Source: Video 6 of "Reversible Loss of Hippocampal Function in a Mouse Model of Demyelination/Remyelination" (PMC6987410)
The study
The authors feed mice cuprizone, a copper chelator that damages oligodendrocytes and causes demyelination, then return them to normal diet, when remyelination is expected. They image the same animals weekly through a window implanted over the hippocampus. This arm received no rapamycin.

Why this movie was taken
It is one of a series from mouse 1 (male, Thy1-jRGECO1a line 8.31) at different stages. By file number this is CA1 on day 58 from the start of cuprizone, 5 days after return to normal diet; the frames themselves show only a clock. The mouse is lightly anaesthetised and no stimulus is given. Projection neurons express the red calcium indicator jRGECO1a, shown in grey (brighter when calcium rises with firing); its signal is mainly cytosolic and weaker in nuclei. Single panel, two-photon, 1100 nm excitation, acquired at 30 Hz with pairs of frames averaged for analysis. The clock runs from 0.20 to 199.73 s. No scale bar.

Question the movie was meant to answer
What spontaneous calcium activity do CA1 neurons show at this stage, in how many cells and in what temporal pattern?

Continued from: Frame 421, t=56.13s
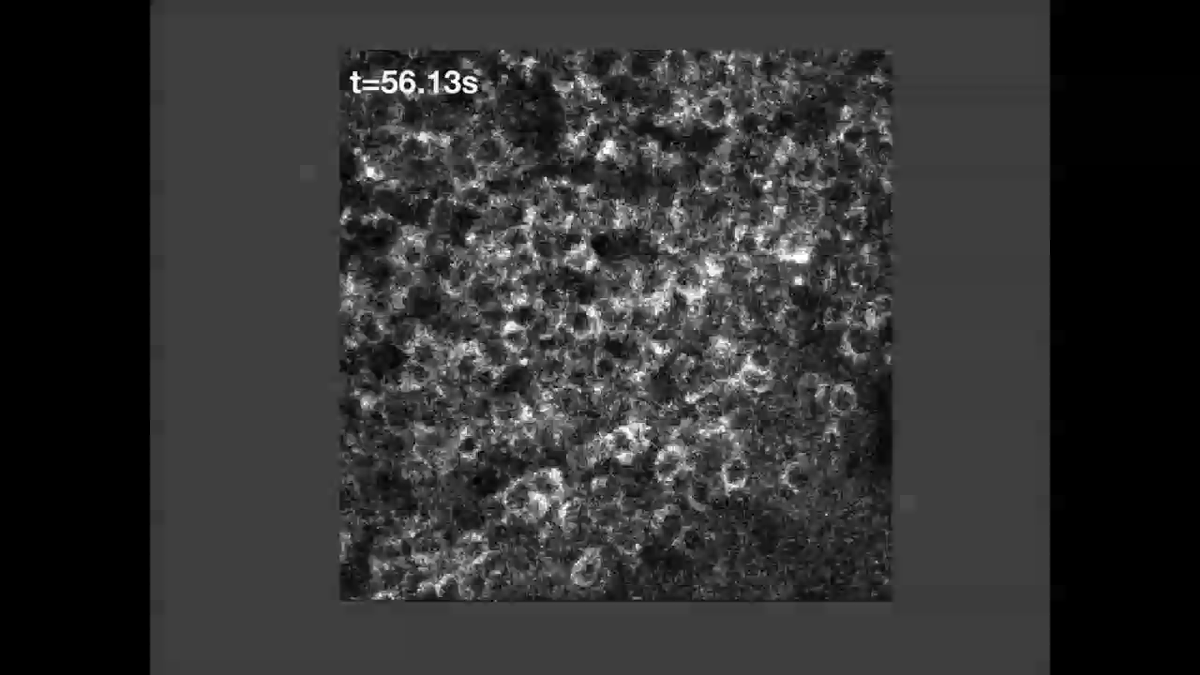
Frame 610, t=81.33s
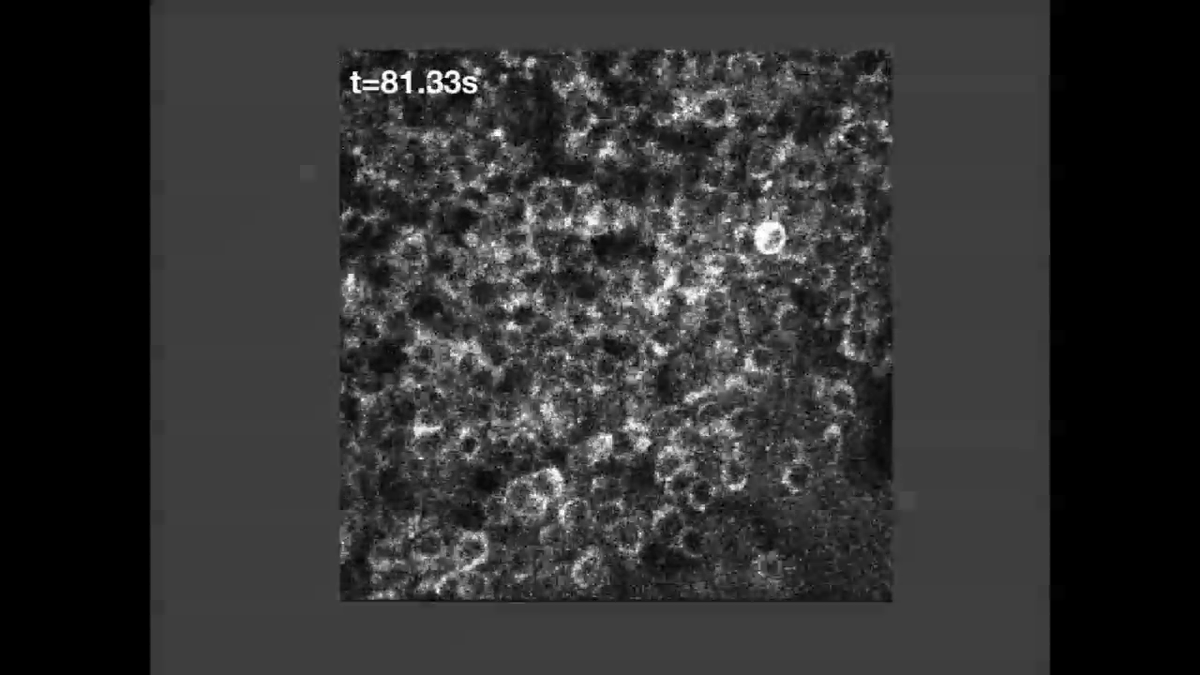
CA1 stays sparse through these 25 s, with one to about four neurons strongly active at most moments, most of the layer at rest and fewer cells active on average than during the 47–54 s spell by a factor of nearly three. The fullest moment is near 65 s, when about eleven cells are active briefly. One cell in the cluster below centre flares at 60.53 s, on top of its raised baseline. A neuron above centre and another just above the cluster follow at 64.53 s, then two adjacent left-of-centre cells and one at right at 68.53 s. By 72.93 s four are strongly bright, including two neighbours near the right edge. At 77.33 s few somata stand out, although the layer's diffuse signal is slightly raised, perhaps from fine processes or cells out of focus.

The neuron just above the cluster fires near 64.5, 72.9 and 79.7 s and is dim between, so it produced separate bursts. At upper right, one neuron is raised at 60.53 s and weakly at 77.33 s, while its touching partner is the standout cell at 81.33 s. Such neighbours probably receive partly different excitation and inhibition.

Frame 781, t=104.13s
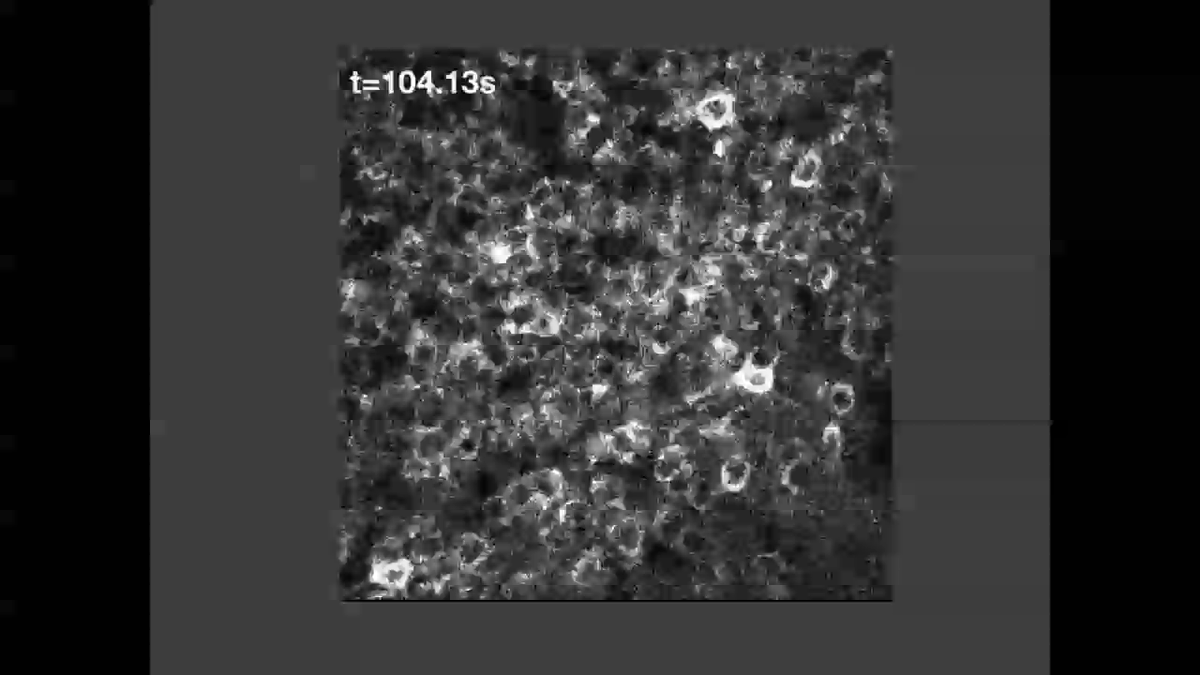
CA1 stays sparse but with short gatherings of about ten active cells, and one of them, at 104.13 s, starts abruptly. In the touching upper-right pair, the neuron bright at 81.33 s has dimmed by 85.33 s, while its right-hand partner is modestly raised, then strongly active at 88.93 s. Neighbours taking turns again suggests each weighs its own excitation and inhibition.

Near 83.5, 86.3 and 89 s about nine to eleven cells are active; at 88.93 s they include an intensely active one below centre and another just beneath it. By 92.53 s these have faded and one neuron above centre dominates. The near-top ring-shaped neuron is raised at 96.53 s, low at 100.53 s and strong again at 104.13 s, so it fired separate bursts. It is then joined by others from lower left to upper right, about eleven cells in all, ten of which rose within the last 0.4 s.

That joint start makes shared excitatory input, perhaps from CA3, plausible at 104.13 s; the 88.93 s group built up less abruptly and is no larger than its neighbours in time. The uneven spacing of such gatherings argues against a regular rhythm.

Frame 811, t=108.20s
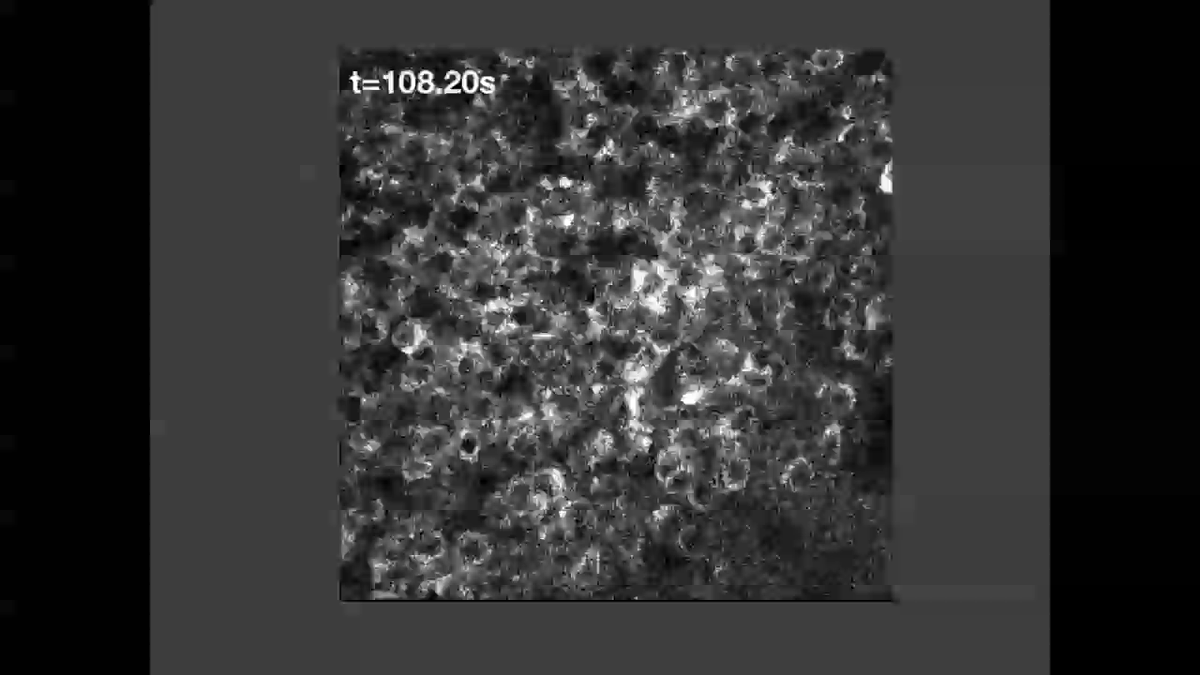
CA1's gathering at 104.13 s breaks up quickly. Most of its bright somata, including the near-top ring-shaped neuron and the one at lower left, have fallen sharply by 104.93 s. The right-of-centre neuron declines over about 2 s, suggesting a stronger or longer burst. Having started within the same 0.4 s, most cells also fade together, as expected of brief bursts set off by one shared input.

Different neurons then fire briefly: two at left and one below centre flare at 105.33 s and are dim by 106.13 s, when a lower-left cell and a small spot above centre are raised. The layer is quiet at 107.00–107.40 s, with almost no strongly active somata.

Within the next 0.8 s, a group right of centre, narrow bright structures just below it that could be processes or edges of cells, a left-hand neuron and one at the right edge become bright. This activity is more concentrated in one patch than the earlier episodes, so locally shared excitation or a brief release from inhibition is plausible. The tissue stays in place, so movement does not explain it, although video compression blurs the outlines at this moment.

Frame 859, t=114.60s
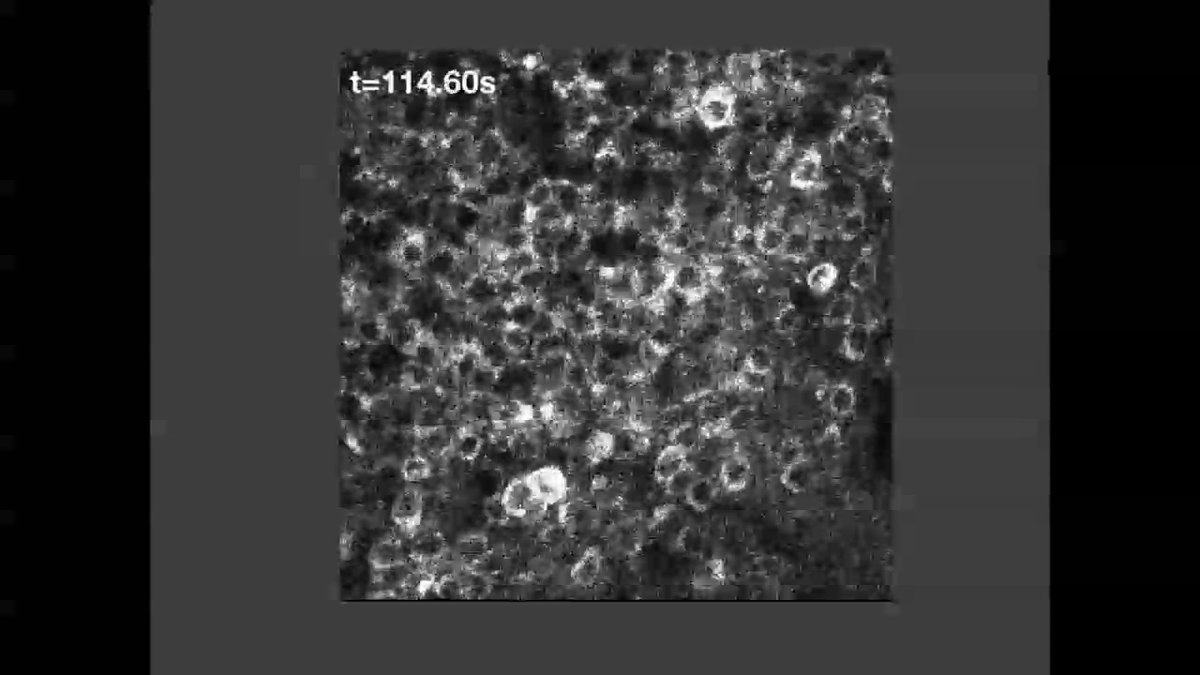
CA1's local patch right of centre holds for about a second, gives way to brief firing by scattered neurons, and then a broad set of cells starts together at 114.60 s. At 109.00–109.40 s the adjoining cells right of centre are strongly active in a clear image, along with a left-hand neuron and one just above the cluster below centre, while the narrow structures beneath them have faded. Neighbouring cells active together support some locally shared drive, though packed cells also mix their signals.

Two ring-shaped lower-right neurons and one above them flare at 110.20 s and are dim by 111.40 s, when a neuron above centre takes over. The layer is quieter at 112.60 s.

In the cluster below centre, the right-hand neuron is strongly active by 113.40 s and still is at 114.60 s, when its touching partner has joined it. Sustained calcium with a delayed partner suggests repeated spiking and overlapping, not identical, input. About fifteen cells are then active across the layer, including two at upper right and one farther down at right, and all but one rose within the last 0.4 s. So sharp a joint start favours a shared excitatory burst over chance overlap.

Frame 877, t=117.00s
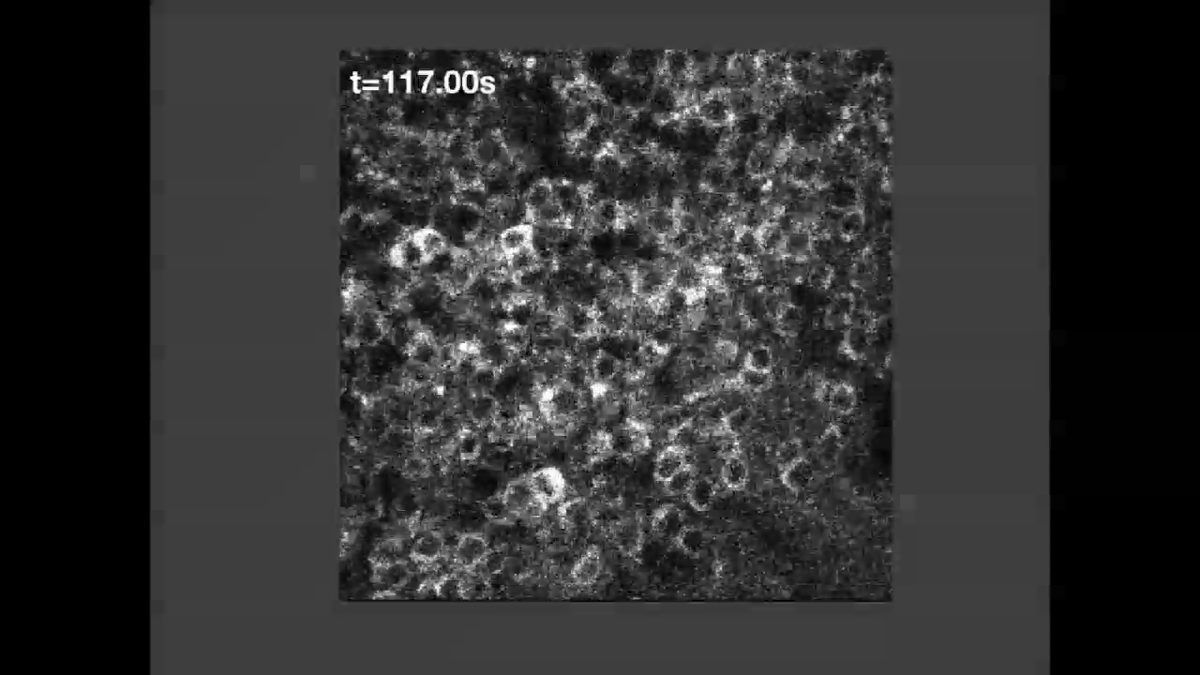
CA1 lets the gathering at 114.60 s collapse within about 0.8 s, and a different small group takes over. The two upper-right neurons and the one farther down at right are dimmer by 115.00 s and near background by 115.40 s. After their near-simultaneous start, this shared decline fits brief bursts set off by one common input. A lower-left neuron flares only at 115.00 s.

In the cluster below centre, the left partner brightens to a peak at 115.00 s, then fades by 115.80 s. The right partner declines to 116.20 s, flares again alone by 116.60 s and is falling at 117.00 s. Its second rise shows a separate burst rather than one prolonged discharge, so the two cells share some activity but probably not all their input.

By 117.00 s, two touching left-hand neurons and another to their right are strongly active; part of the pair had already risen by 116.60 s. Locally shared excitation is possible, but most of the layer stays low.

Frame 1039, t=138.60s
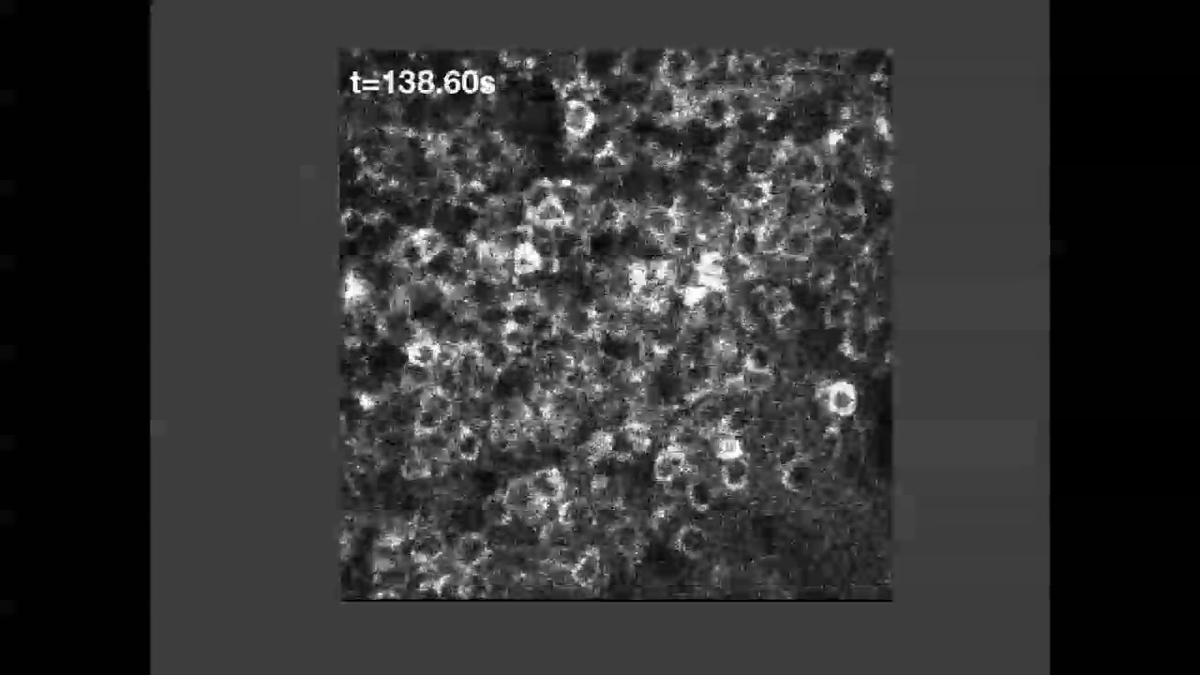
CA1 stays sparse for much of these 21 s, then activity builds from about 134 s and a broad set of neurons starts together at 138.60 s. The left-hand pair has dimmed by 120.60 s, when one cell near the top and another at upper right stand out. A lower cell is prominent at 124.20 s, followed by a left-hand neuron and a small group right of centre at 127.80 s. The layer is nearly quiet at about 130–131.5 s.

By 135.00 s, the right partner in the cluster below centre has fired again, and two touching neurons at right are raised. At 138.60 s one of that pair is strongly active while its partner has faded, so their activity overlaps without matching. About fifteen somata are now active, from near the top to lower right, rivalling 15.67 and 114.60 s; some cells were already firing in the previous seconds, but nearly all of these rose within the last 0.4 s. Shared excitation arriving on an already raised background is plausible.

The patch right of centre is active again, modestly strengthening the case for local shared input, although compression makes its outlines jagged.

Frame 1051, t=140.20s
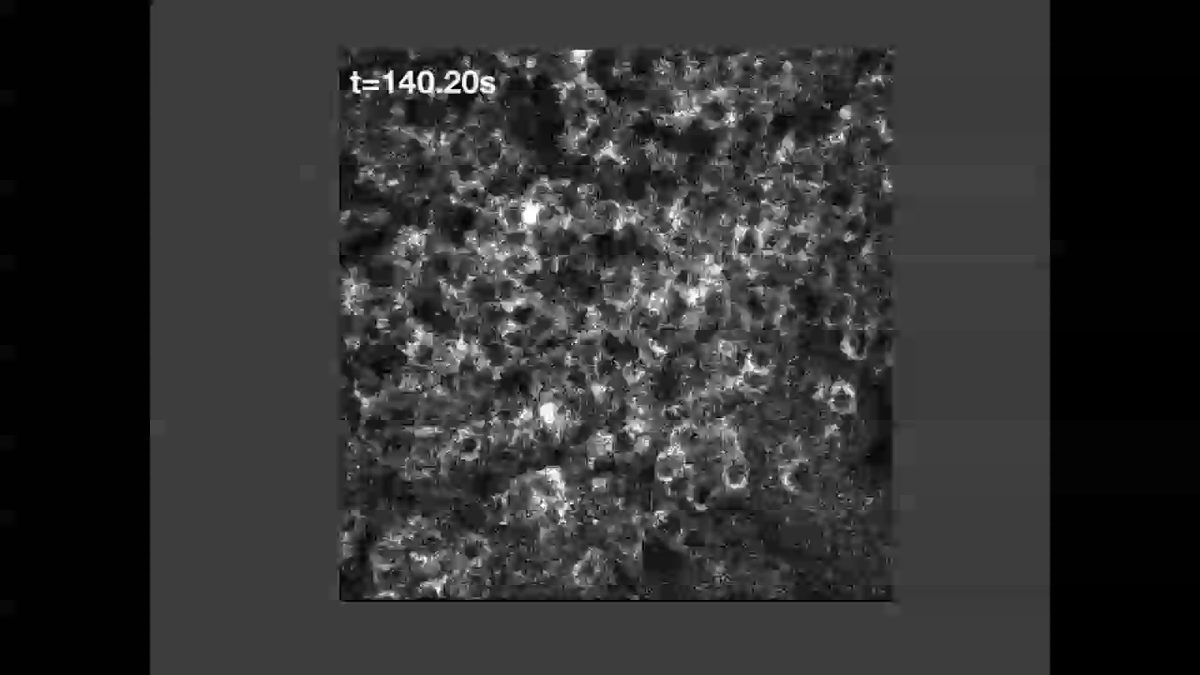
CA1's broad gathering at 138.60 s breaks up at different speeds in different neurons, leaving a mostly quiet layer with a few active cells. The near-top ring-shaped neuron has dimmed by 139.00 s and the bright left-of-centre neurons by 139.40 s, as expected after brief bursts. The patch right of centre shrinks to one compact bright soma, which persists to 139.80 s, and the ring-shaped neuron at right also holds its calcium until then. Those two probably kept spiking, so the shared input that started most cells within 0.4 s set off discharges of unequal length.

Meanwhile, a ring-shaped neuron above centre flares at 139.00 s and fades as a compact structure at its lower-left edge brightens, perhaps an adjoining neuron. By 140.20 s that structure and a cell just above the cluster below centre stand out. Image distortion at 140.20 s makes the last drops, and the compact shapes, less certain.

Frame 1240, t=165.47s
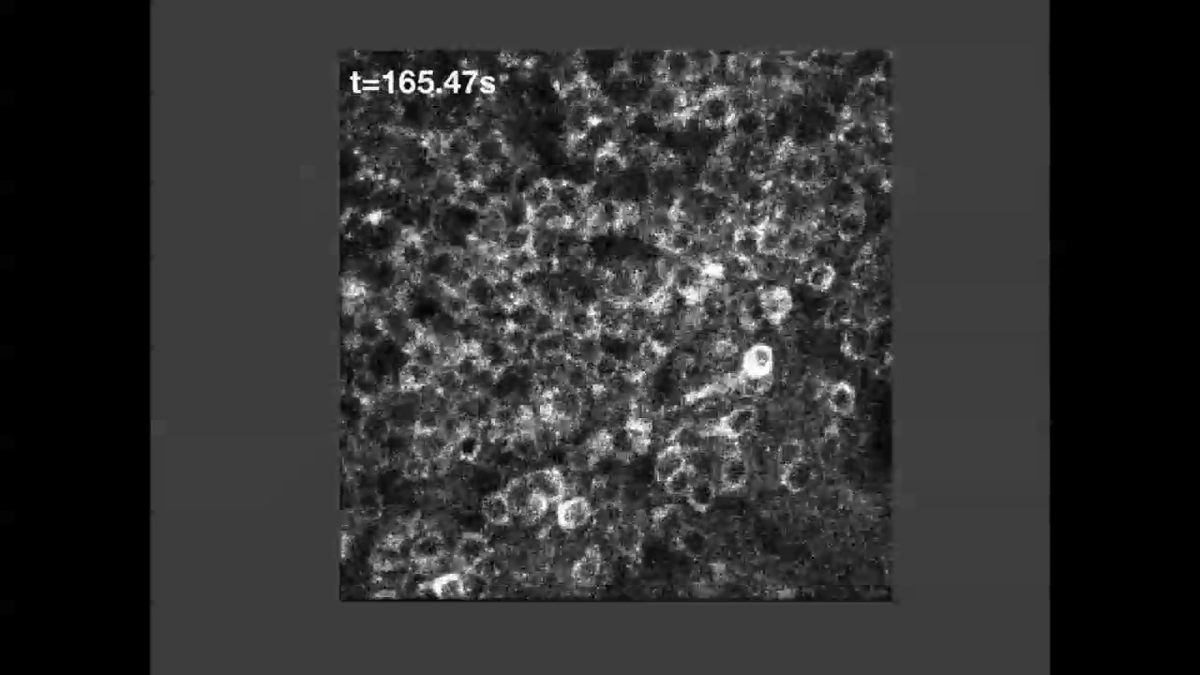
CA1 returns to sparse firing for most of these 25 s, but a gathering as large as any so far interrupts it at 158.6 s. About sixteen cells are then active, two-thirds of them having risen within the last 0.4 s and the rest 0.4 s earlier; they are spread from near the top to the lower layer, and by 159.4 s only about six remain active. Shared excitation with slightly staggered starts is plausible. At other moments roughly two to five neurons are strongly active, and almost none at about 151–152.6 s.

Neighbours again take turns. A lower-left neuron active at 144.60 s gives way to the cell beside it at 148.60 s, which is dim afterwards and bright again at 165.47 s, so it fired separate bursts. In the cluster below centre, the upper neuron flares at 157.00 s and its lower-right partner stands out at 165.47 s. A right-of-centre neuron strong at 161.47 s has fallen by the end, while its touching partner is moderately raised. Each probably weighs its own excitation and inhibition.

By 165.47 s one right-hand neuron is intensely active, and a process pointing toward it is brighter. This is perhaps its dendrite, admitting calcium as spikes travel back into it, although part of the process was visible before the soma fired, so it could belong to another cell.

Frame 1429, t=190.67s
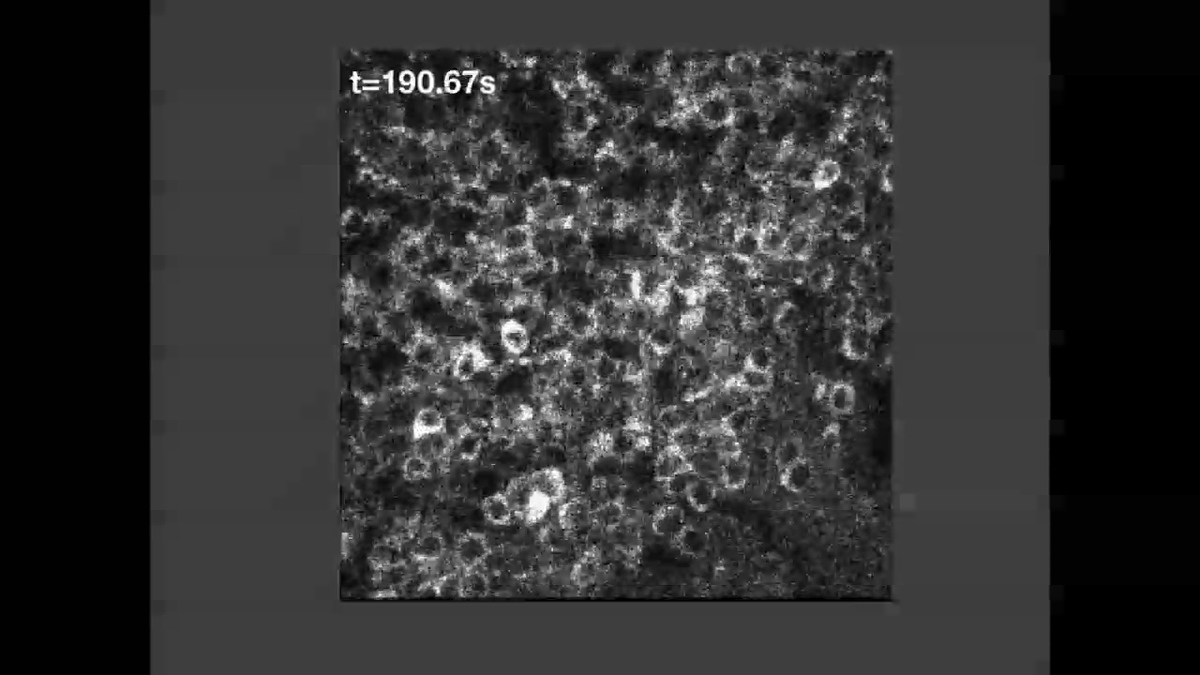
CA1 keeps its sparse, changing pattern, usually with only a few strongly active neurons. About a dozen are active near 175 s and again about eleven near 185.5 and 187 s, as recruits overlap instead of starting as one; by 190.67 s about five or six are bright, mainly at left and below centre.

Touching neurons again take turns. The right-hand neuron bright at 165.47 s falls while the cell touching it from below is strongly active at 169.47 s. In and beside the cluster below centre, the upper neuron stands out at 182.27 s, a cell farther to the lower right at 186.27 s and the inner neuron just below the upper one at 190.67 s, when the upper is near its usual, high resting level. This fits separately weighted excitation and inhibition, not a joint discharge of the cluster. Two left-hand neurons bright at the end had fired earlier, at 169.47 and 178.27 s, so some cells fire repeatedly.

The process beside the right-hand pair is brightest at about 173.5–173.9 s, when both somata are dim, so it more likely belongs to another cell, though local dendritic calcium entry is possible.

